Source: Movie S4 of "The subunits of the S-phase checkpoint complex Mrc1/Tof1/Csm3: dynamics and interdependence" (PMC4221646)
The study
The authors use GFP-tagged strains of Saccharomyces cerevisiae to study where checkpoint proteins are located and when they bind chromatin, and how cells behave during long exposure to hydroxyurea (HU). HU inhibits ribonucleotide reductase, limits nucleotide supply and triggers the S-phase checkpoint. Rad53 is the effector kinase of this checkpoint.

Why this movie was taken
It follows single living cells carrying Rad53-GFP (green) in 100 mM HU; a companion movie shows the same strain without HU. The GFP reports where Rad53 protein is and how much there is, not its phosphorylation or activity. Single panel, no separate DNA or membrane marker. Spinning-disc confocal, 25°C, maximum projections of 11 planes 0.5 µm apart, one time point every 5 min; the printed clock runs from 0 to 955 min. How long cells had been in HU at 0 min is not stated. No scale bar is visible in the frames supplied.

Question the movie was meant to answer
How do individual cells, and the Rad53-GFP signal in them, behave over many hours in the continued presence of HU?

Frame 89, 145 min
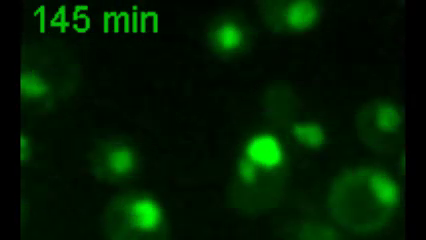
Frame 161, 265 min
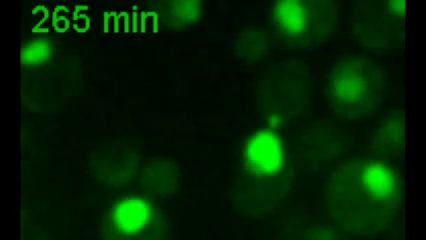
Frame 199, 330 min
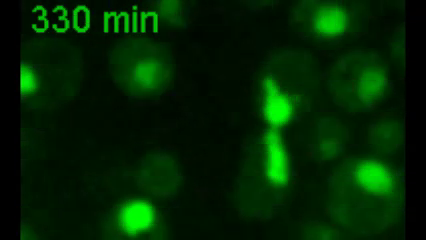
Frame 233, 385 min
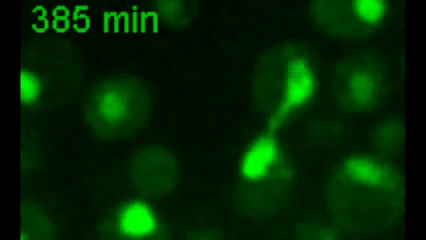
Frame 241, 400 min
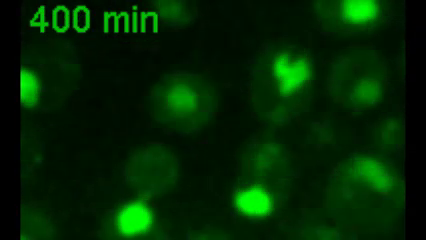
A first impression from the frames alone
A nuclear lobe facing away from the bud disappears as the bud-directed nuclear projection develops. Seen: in the brightest cell a dimmer lobe extends into the mother body from about 115 min, becomes a thick arm at 245 min and is withdrawn by 265 min. The bud-directed knob appears at 255 min. In the lower daughter a side lobe grows from about 490 min, coexists with the first bud probe at about 585–600 min, shrinks by 610 min as the probe lengthens, and is no longer distinct as the bud lobe fills. The lower-left nucleus also has an extra lobe away from its bud at 565–570 min, shortly before transit. Established: yeast delayed in mitosis can form nuclear envelope flares, often next to the nucleolus. Inference: the lobe may be an envelope reservoir made while growth continues, whose membrane is later drawn into the bud projection. The dimmer signal could mean a thinner region or one from which Rad53 is partly excluded, such as the nucleolus. I know of no test of this exchange, but have not searched.

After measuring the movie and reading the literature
Nuclear bulge sometimes shortens at bud entry
In 2 of 5 measured yeast nuclei in hydroxyurea, a dim bulge pointing away from the bud shortened in the same few minutes that the nucleus first pushed into the bud, but one nucleus showed the reverse order and the movie cannot show whether membrane moves between the two.

The decisive test of the proposal, following envelope from lobe to bud, cannot be run: the movie is a one-colour maximum projection without envelope, nucleolar or DNA marker. What can be tested is timing, and it came out mixed: 2 of 5 nuclei fit sharply, one fits late, one weakly, one is reversed.

Yeast nuclei divide inside an intact envelope. When division is delayed, surplus envelope can bulge out as a flare, usually beside the nucleolus. The lobes here are real. In the brightest cell a dim lobe grows from about 120 min into a thick arm at 245-250 min. At 250-255 min its reach falls from 41 to 26 px as bud-side signal goes from 0 to 299 px, the largest fall in that record at three thresholds. A late cell at left, not on the first reader's list, does likewise at 870-880 min: lobe area 477 to 261 px, bud 0 to 372 px, but not at the lowest threshold. In the lower daughter lobe and probe coexist, and lobe area is greatest 15 min after the probe begins.

Against a rule: the lower-left nucleus has its probe about 160 min before any lobe. The brightest cell shows neck signal before its lobe and regrows arms with the bud full. Dim area does not fall significantly in the brightest cell or at all in the lower daughter. Over whole records reach and bud area are uncorrelated (rho -0.22 to 0.12). Lobes lose 71-450 px, bud lobes reach about 1,080-1,800 px, and total area rises. Projected GFP area is not membrane area, and bodies are partly clipped. Frames and necks were chosen by hand, and ranks are uncorrected.

By eye, 0 of 3 other movies show the exchange; this was not measured.

Best reading, inferred: a known flare, probably nucleolar, pulled in as the nucleus is drawn through the neck. Plain mechanical rounding, vacuole contact (rings) and chance remain open. The source text read, Figure 5 and the Figure S2 legend report only slow cycling in HU; the S2 image could not be viewed. The nearest paper, a review, already describes nucleolar flares in mitotic delay and speculates that they are envelope meant for anaphase. What is left as new is the timing in 2 of 5 nuclei of one movie. The main flare papers were not opened.

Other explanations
1. Mechanical rounding or pulling of the whole nucleus, with no reservoir: about 20%. For: nuclei change shape every 5 min and arms return later. Against: nothing in these data separates it clearly from the best explanation.
2. Vacuole-shaped nucleus as main cause: about 10%. For: rings with dark centres at about 590 and 685-710 min; PMC9375157 shows flares and doughnut nuclei around vacuoles. Against: early arms in the brightest cell are fairly straight; no vacuole marker, so this is weak.
3. Chance timing or rotation out of view in projection: about 15%. For: 2 of 5 sharp, 1 of 5 reversed, no whole-record correlation, uncorrected ranks. Against: the brightest cell's drop is the largest in its record at all three thresholds, and late left was not on the first reader's list.

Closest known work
Nearest: PMC10298490 (opened, passages), a review: flares adjacent to the nucleolus in mitotic delay, and surplus envelope going into projections when the spindle does not stretch the nucleus. Same: lobe type and most of the reservoir idea. Left as new: the timing of lobe shortening at first bud entry (2 of 5 nuclei), in HU.
PMC9375157 (opened, passages): nocodazole arrest, flares with rDNA around vacuoles, doughnut nuclei. Same: shapes. Different: no bud entry followed to lobe loss in the passages read.
PMC5365125 (opened, passages): Cdc20 depletion, chromatin crosses the neck repeatedly, nucleolus stays in mother, vacated envelope looks collapsed. Same: neck transits. Different: envelope spans the neck; no away-lobe exchange in passages read.
Not opened: Witkin et al. 2012 and Walters et al. 2014 (known from the reference list; a guessed id for the first was not in the open collection); PMC2222239 (search result only).

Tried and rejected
Segmentations in checks are not used: opening disc too small and neighbouring cells in the bud wedge; a check also crashed. The opening-based lobe area in a check missed lobes that are visible in its own overlay (130, 210, 245 min), so its zero counts are not used as negatives; its bud areas, total areas, intensities and lower-left bud timing are used. The reach measure does find the visible lobes. Late right nucleus excluded: it fades and is not detected at 925-935 min, so its lobe and later probe are not counted for or against. A general coupling of lobe and bud areas was tested and rejected.

